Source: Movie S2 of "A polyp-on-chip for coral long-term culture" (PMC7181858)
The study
The authors chemically induce single polyps of the stony coral Pocillopora damicornis to detach from small colony fragments, place them in the microwells of a transparent chip, and compare culture in flowing and in still seawater. An intact polyp has a mouth, twelve tentacles and mesenteries, and carries symbiotic algae (zooxanthellae).

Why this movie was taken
It is part of the description of polyps kept in the chip under flow. The text cites it for a polyp about one day after transfer, with filter-sterilised artificial seawater at 30 µL/min; culture was at 26 °C. It is one panel, apparently ordinary transmitted light with no fluorescent marker; the exact microscope is not stated. By design the round microwell holding the polyp is 1.5 mm in diameter and 500 µm deep, surrounded by a shallower circular channel 3 mm in diameter that buffers the flow. No clock or scale bar is visible in the first and last frames; the frame interval and playback speed are not stated.

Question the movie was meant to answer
What do the body and tentacles of a single polyp do in the microwell under flow?

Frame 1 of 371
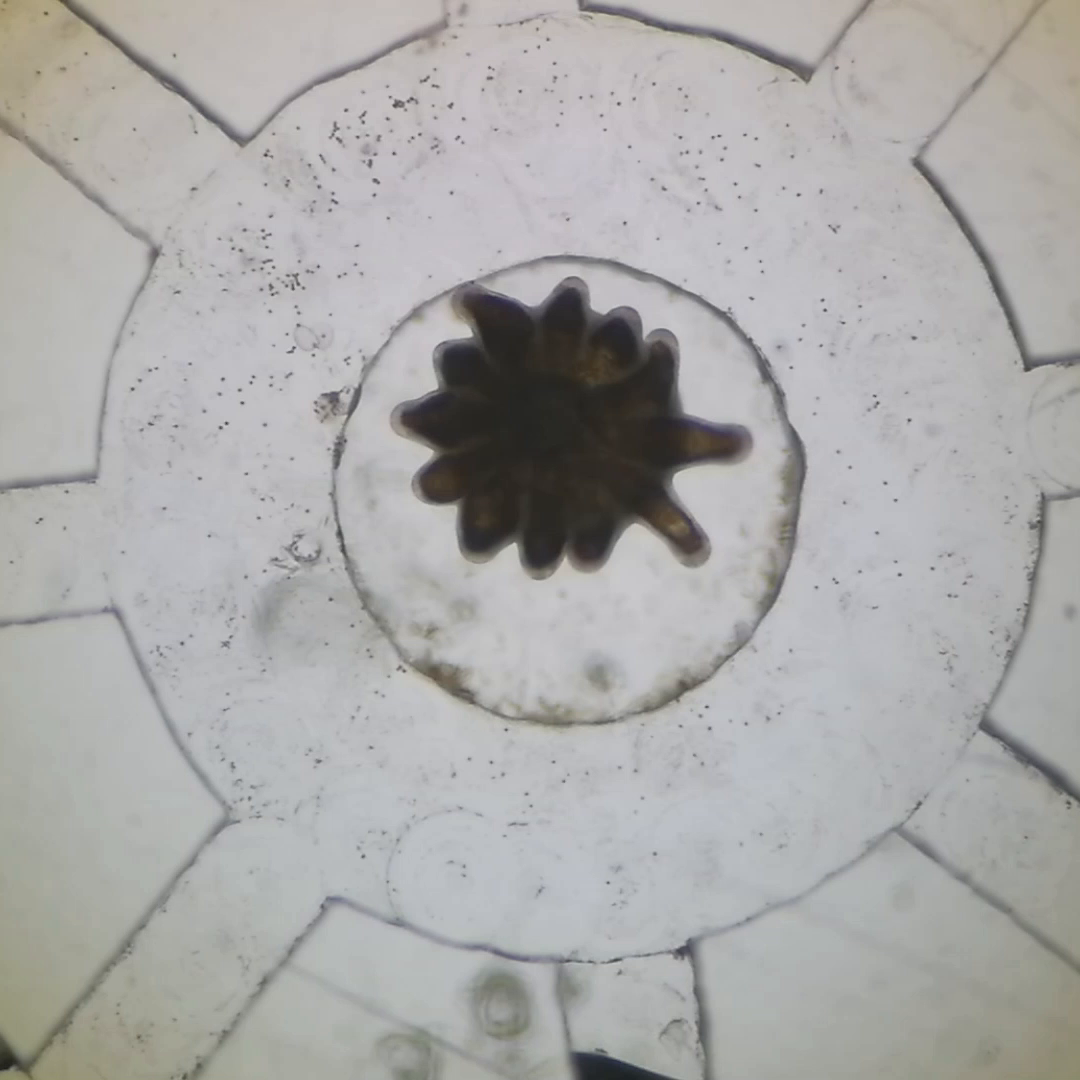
A single *Pocillopora damicornis* polyp, freed from its colony, sits in the microwell as a complete small animal, its twelve tentacles ringing a dense central body. It has two cell layers around a gastrovascular cavity: an outer epidermis, and an inner gastrodermis whose cells house the zooxanthellae. That arrangement shows here as dark, algae-packed tissue inside a clear rim, which is widest at the tentacle tips, where corals of this kind concentrate stinging cells.

In cnidarian polyps generally, the tentacles are hollow and open into the cavity. Epitheliomuscular cells, coordinated by a nerve net, squeeze or relax against the enclosed seawater, so a tentacle lengthens when fluid fills it and shortens when its longitudinal fibres contract. The movie asks whether the isolated polyp still does this under gentle flow, about a day after transfer.

The polyp is now partly expanded. Most tentacles are short and blunt, but two neighbours are longer and slimmer, with lighter cores consistent with fluid-filled lumens and thinly spread algae. This unevenness suggests that tentacles are controlled individually, though tilt could foreshorten some. The dense algae argue against severe bleaching. The mouth and mesenteries cannot be resolved through the opaque body, and one frame cannot show movement.

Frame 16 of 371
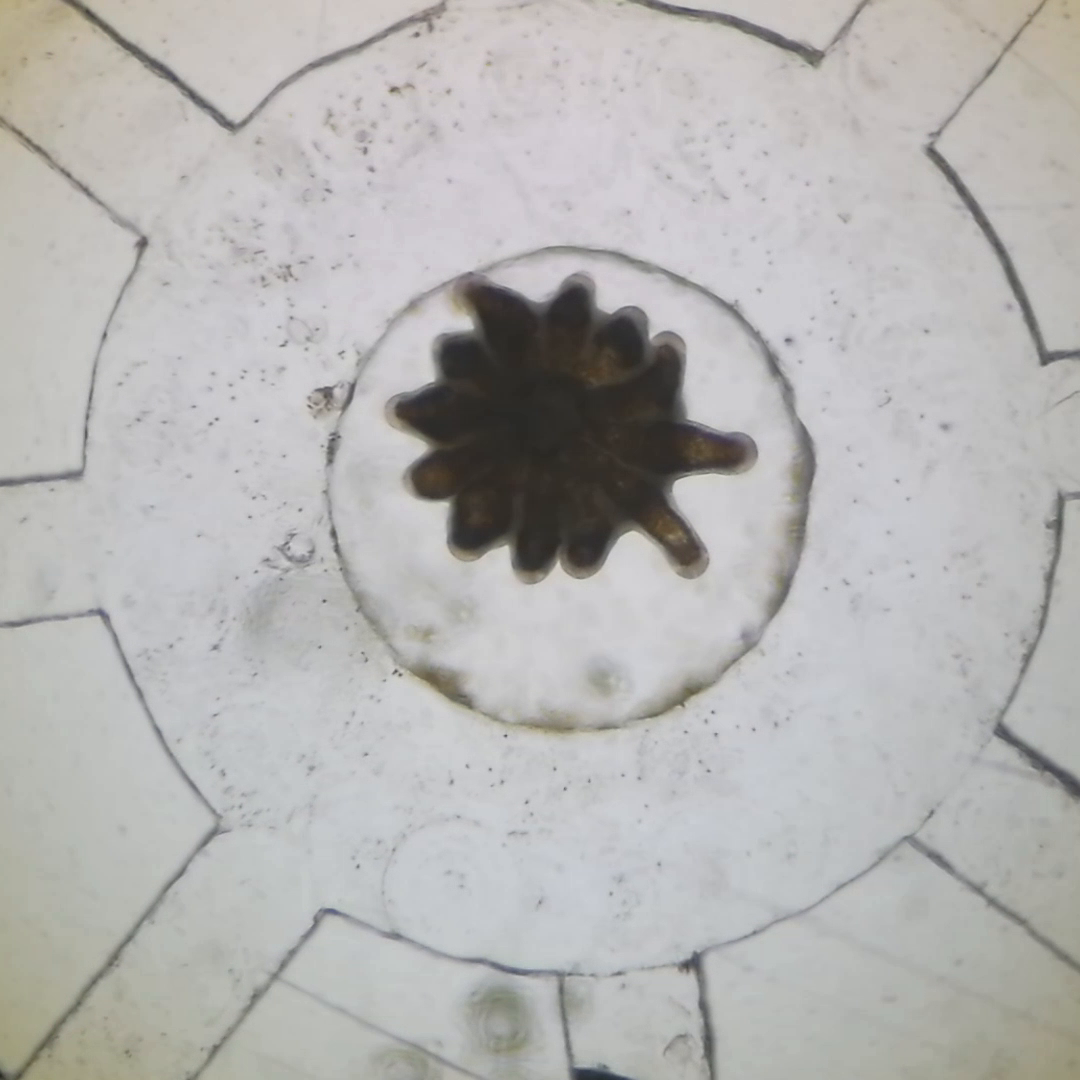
The polyp is turning slowly in its well as one body, by only a few degrees, while holding almost the same shape. Every tentacle tip has crept the same way round (clockwise as viewed) against the fixed well wall, the gradual drift expected of an animal not firmly anchored. The tentacles did not produce this by bending one by one, because they have kept their spacing and relative lengths.

The drive is probably either beating cilia on the epidermis, which in other corals move seawater and mucus across the surface, or drag from the perfused seawater. This movie cannot separate them, since neither cilia nor flow is visible.

The polyp looks slightly larger, but the well has enlarged by about the same proportion, so this is refocusing or magnification rather than inflation. The two long tentacles remain extended and the others short, so no general contraction has occurred.

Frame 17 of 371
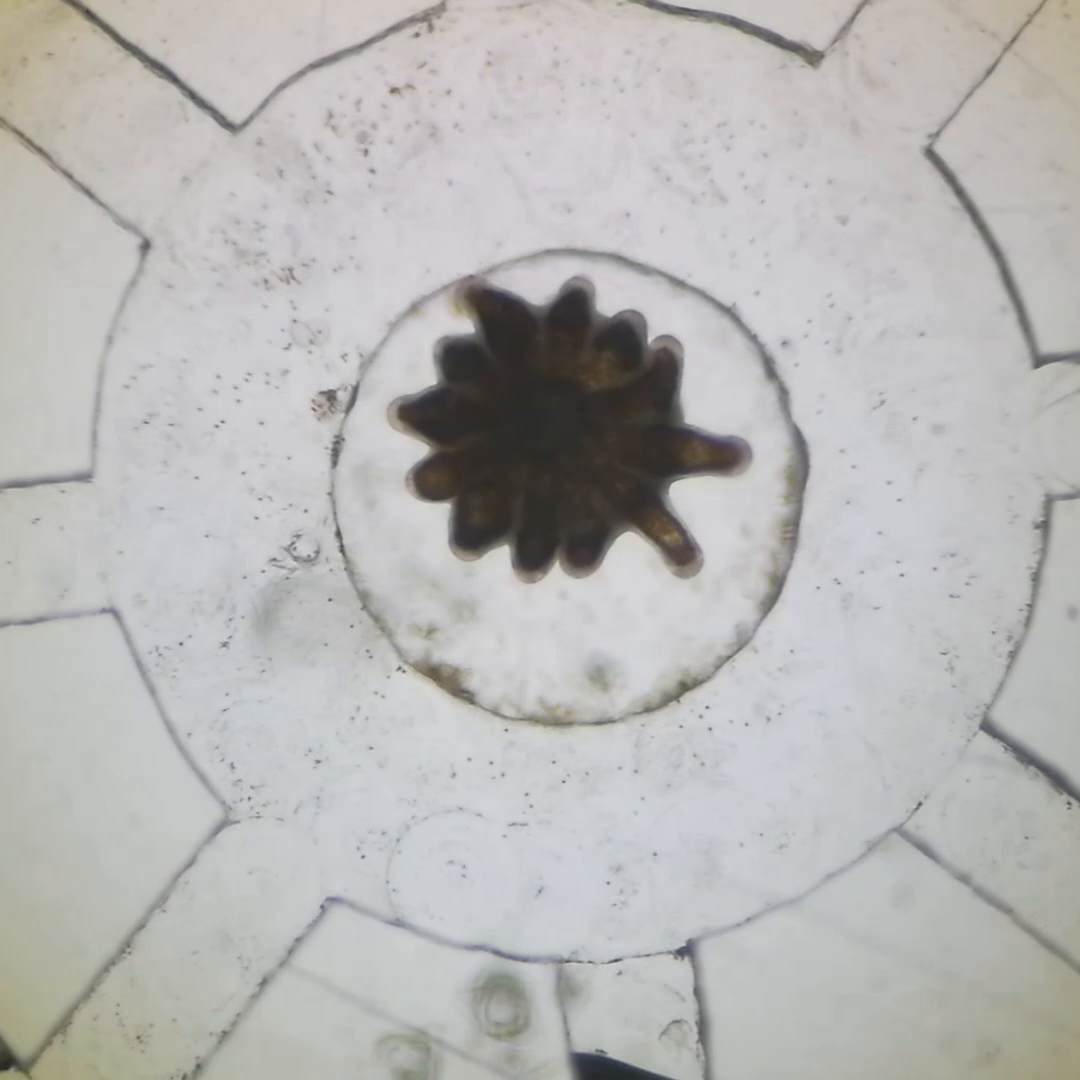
The polyp holds its partly expanded posture over this single frame step. The two long tentacles stay extended, and the others stay short and evenly spaced around the body, with no twitch or withdrawal. Its outline is about 2% smaller, but the well and surrounding channel have shrunk by a similar proportion, so this is a focus or magnification shift rather than contraction. That supports the earlier reading that the slight enlargement was optical too.

Any further turning is too small to separate from this shift, which fits a slow drift rather than sudden swings. Holding the two tentacles out while their neighbours stay short probably reflects steady fluid pressure in their lumens, balanced by low tone in the longitudinal muscle fibres, although neither can be measured here. One step without movement does not show that the polyp is inactive, especially as the frame interval is unknown.

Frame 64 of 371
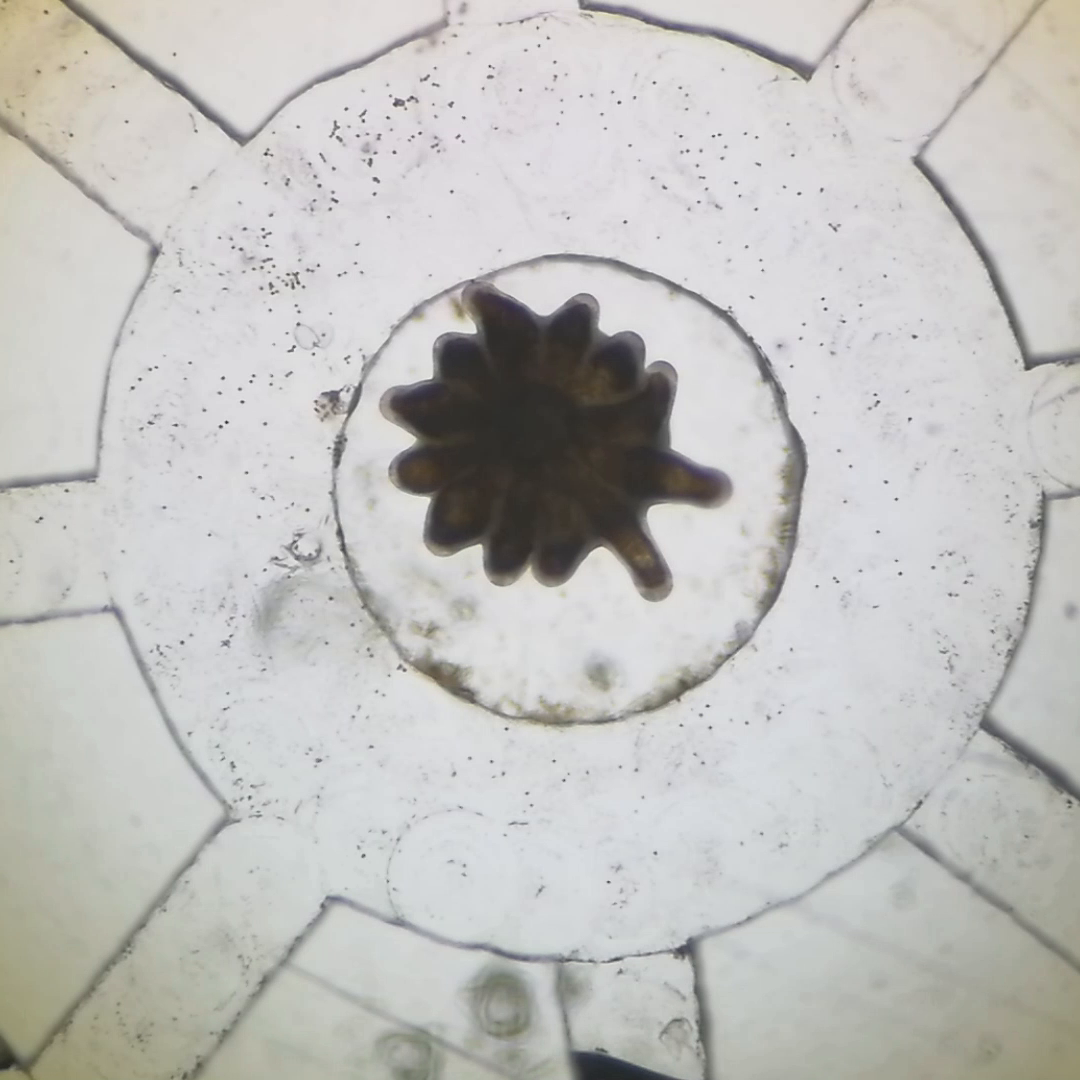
The polyp keeps turning clockwise, now by a further 7–9°, but it is swinging around one edge of its body rather than spinning about its mouth. The tentacle tip beside the well wall barely moves, while the two long tentacles on the opposite side sweep furthest and the tissue between shifts along the same arc. That refines my earlier picture of a freely drifting animal: this tip is probably caught or lightly stuck, perhaps by mucus or stinging-cell threads, although overlap with the wall in projection does not prove contact.

The turn builds up gradually, without jerks, which fits a weak, steady push from epidermal cilia or perfusion better than muscular strokes. The tentacles largely keep their lengths and order, the two long ones staying extended, so the muscles are mainly holding posture. The sharper tissue edges come from refocusing, and there is no clear sign of inflation, withdrawal or feeding movements.

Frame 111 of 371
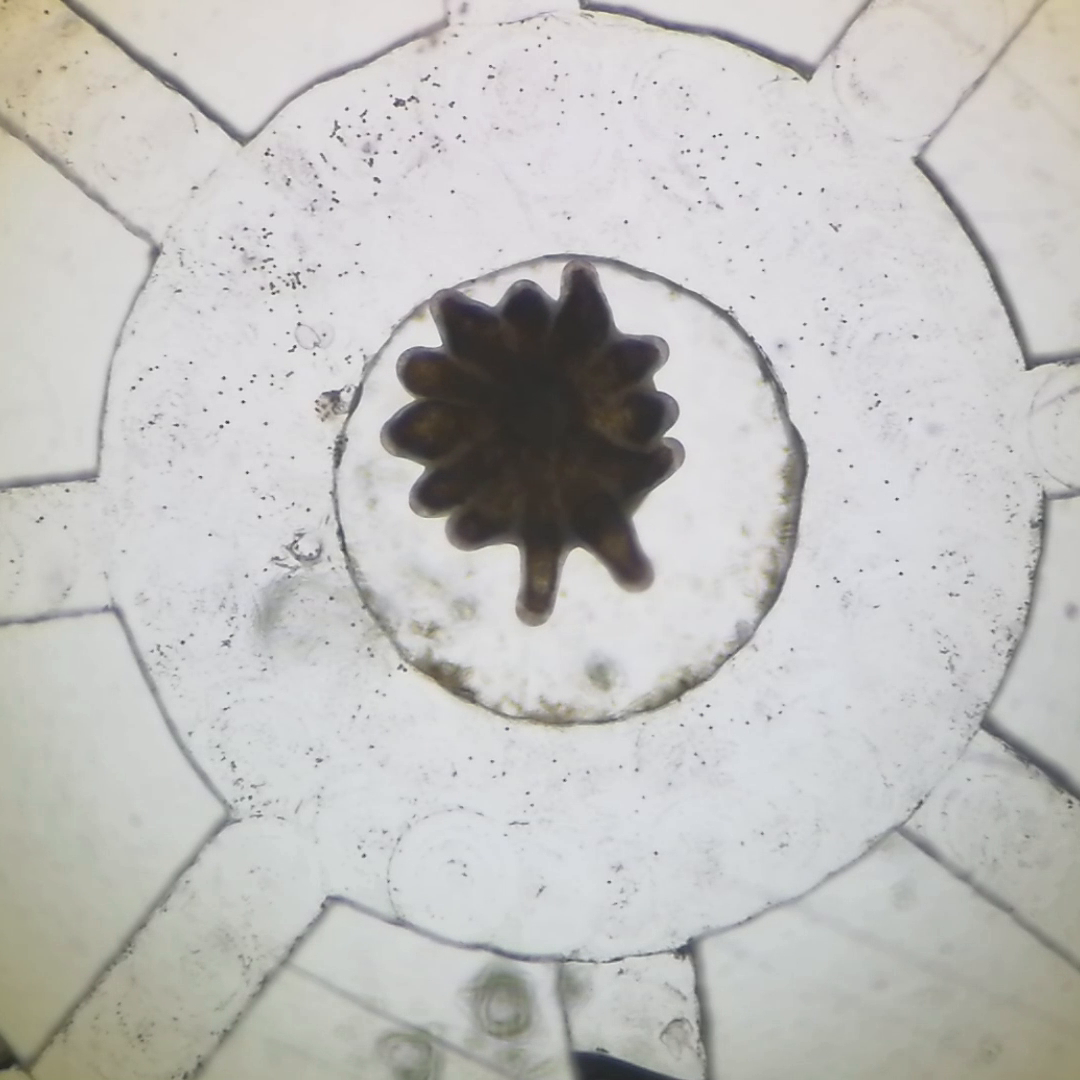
The polyp has broken out of its pivoting motion and now turns clockwise almost about its own centre, by roughly 40° in about as many frames as the previous 7–9° took. The turn starts slowly, then speeds up as the tentacle tip at the well wall begins to move, from about 0.2° per frame to about 1° per frame; that tip slides some 0.35 mm along the wall. My earlier "caught tip" was therefore at most a temporary hold. The tip looked slightly hooked against the wall and becomes rounder once it is moving, which favours real contact. A weak mucus or stinging-thread attachment probably gave way, letting a steady push from cilia or perfusion turn the body faster, though a stronger push would look similar.

The tentacles keep their order and the pale patch in the body turns with them, so the animal moves as a unit, without rowing strokes. Both long tentacles keep their reach from the body centre to within about 1% and keep their widths, so neither has contracted. The broader of the two swings only about 2–3° toward its slimmer neighbour, from 37° apart to about 34.5°. That could be a slight bend at its base or a small tilt of the body as it came free. The body shows no general withdrawal.

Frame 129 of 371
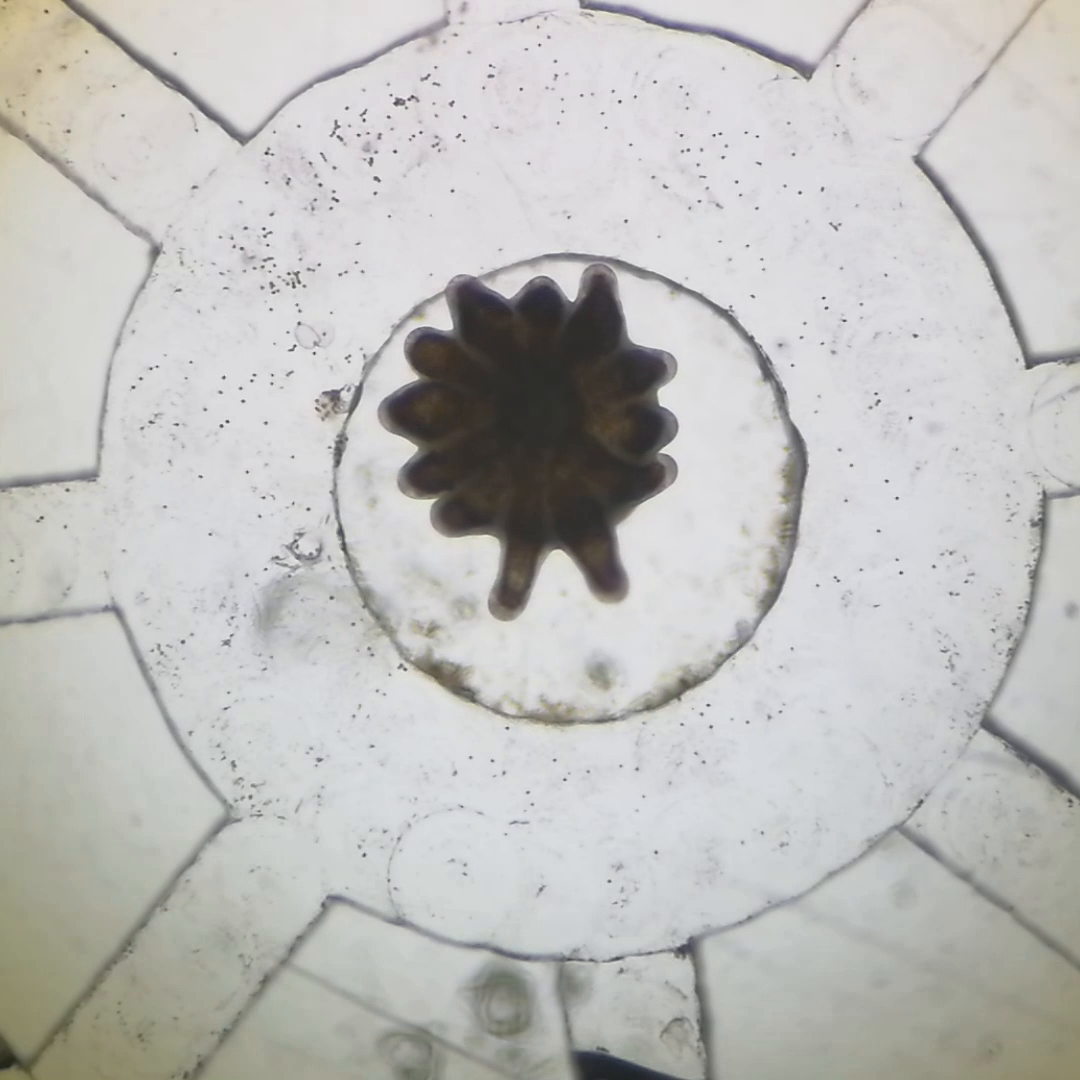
The polyp goes on turning clockwise about its own centre, but it is losing speed. It covers only about 8° in 18 frames, roughly half its earlier average rate, and its steps shrink to about 0.3° per frame toward the end. All the tentacle tips move through nearly the same angle, so this is still passive turning of the whole body, not tentacle strokes. Two tips lie at or very near the well wall, and friction or mucus there may be braking a steady push from cilia or perfusion. A weaker push would slow it the same way, and a single top view cannot tell these apart.

The two longer tentacles keep their lengths, their widths and, within about a degree, the angle between them. The short ones hold their reach too, and the body keeps its size. The muscles therefore appear to hold a steady posture, and neither the fast turn nor the slowing is accompanied by contraction.

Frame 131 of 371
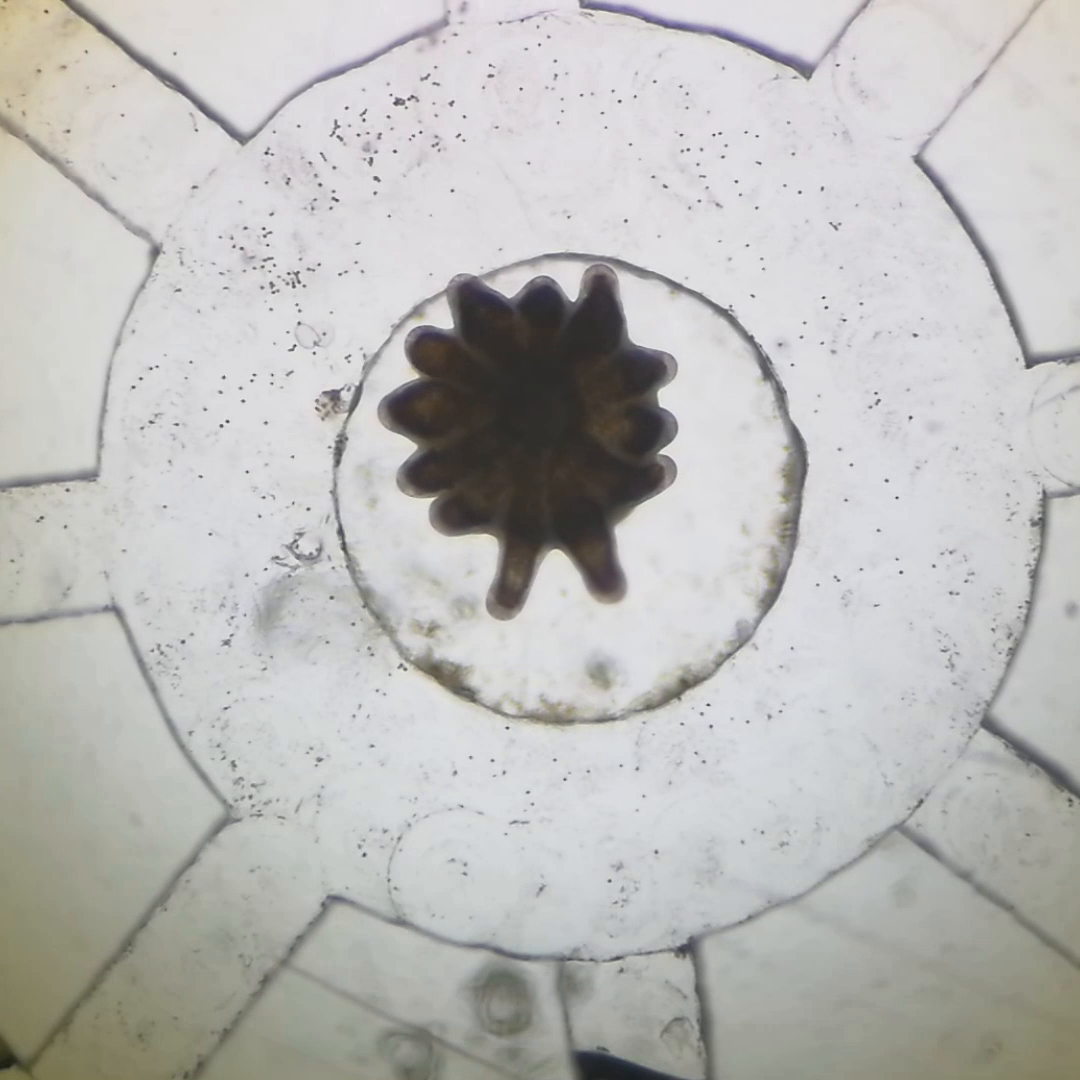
The polyp keeps turning slowly clockwise, by about half a degree over these two frames. At roughly 0.25–0.3° per frame it has settled at the slow pace it had already reached, so the slowdown has levelled off rather than ended in a halt. The movement at the tips near the well wall is too small to judge by eye.

A millimetre-sized animal moving slowly in seawater probably coasts very little, so its speed should closely follow the balance between the driving push and the resistance. Continued turning means that cilia or perfusion still outdo any wall friction or mucus drag.

The muscles show no new action: both longer tentacles keep their lengths and separation, and the short ones neither extend nor withdraw. The body tissue looks slightly darker without any change in outline, which is more likely an exposure shift than contraction packing the algae closer together.

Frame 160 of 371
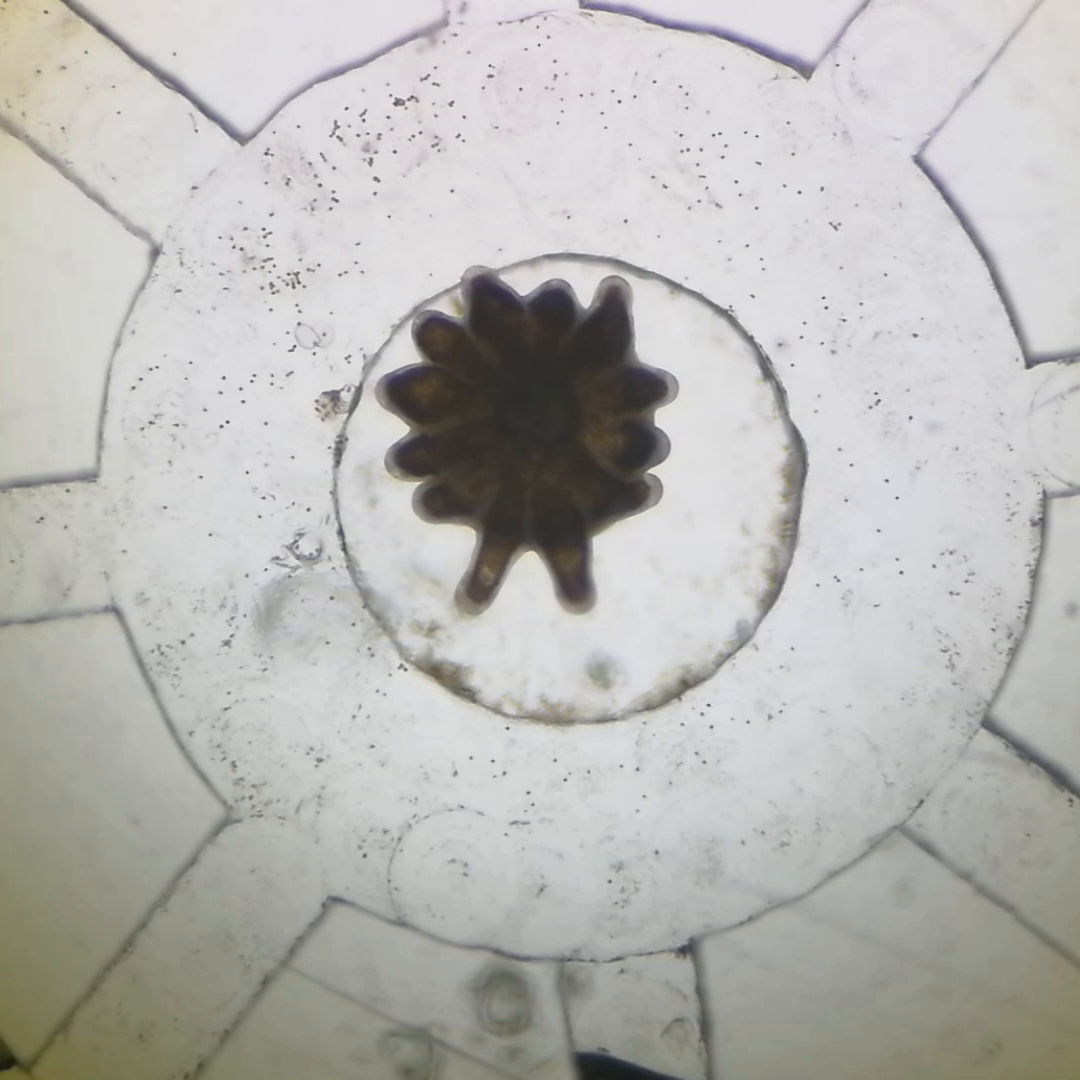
The polyp is still creeping clockwise, turning by a further 8–9° or so in 29 frames, about 0.3° per frame against roughly 0.45° while it was slowing. The pace sags to a little over 0.2° per frame about two-thirds of the way through, then rises again. The turn accumulates gradually, with no sudden release. The tips near the well wall move along it while the long tentacles opposite sweep the other way and somewhat further, so the axis lies slightly to the wall side of the body centre, without a fixed pivot at a tip.

One short tip now projects past the well rim without flattening or bending, so it may lie over the shallower ledge rather than press on the wall. Any contact there slips, and a weak push from cilia or perfusion still overcomes it.

The muscles appear to be holding posture. Both longer tentacles keep their lengths and the angle between them, and the pale body patch travels round with the short ones.

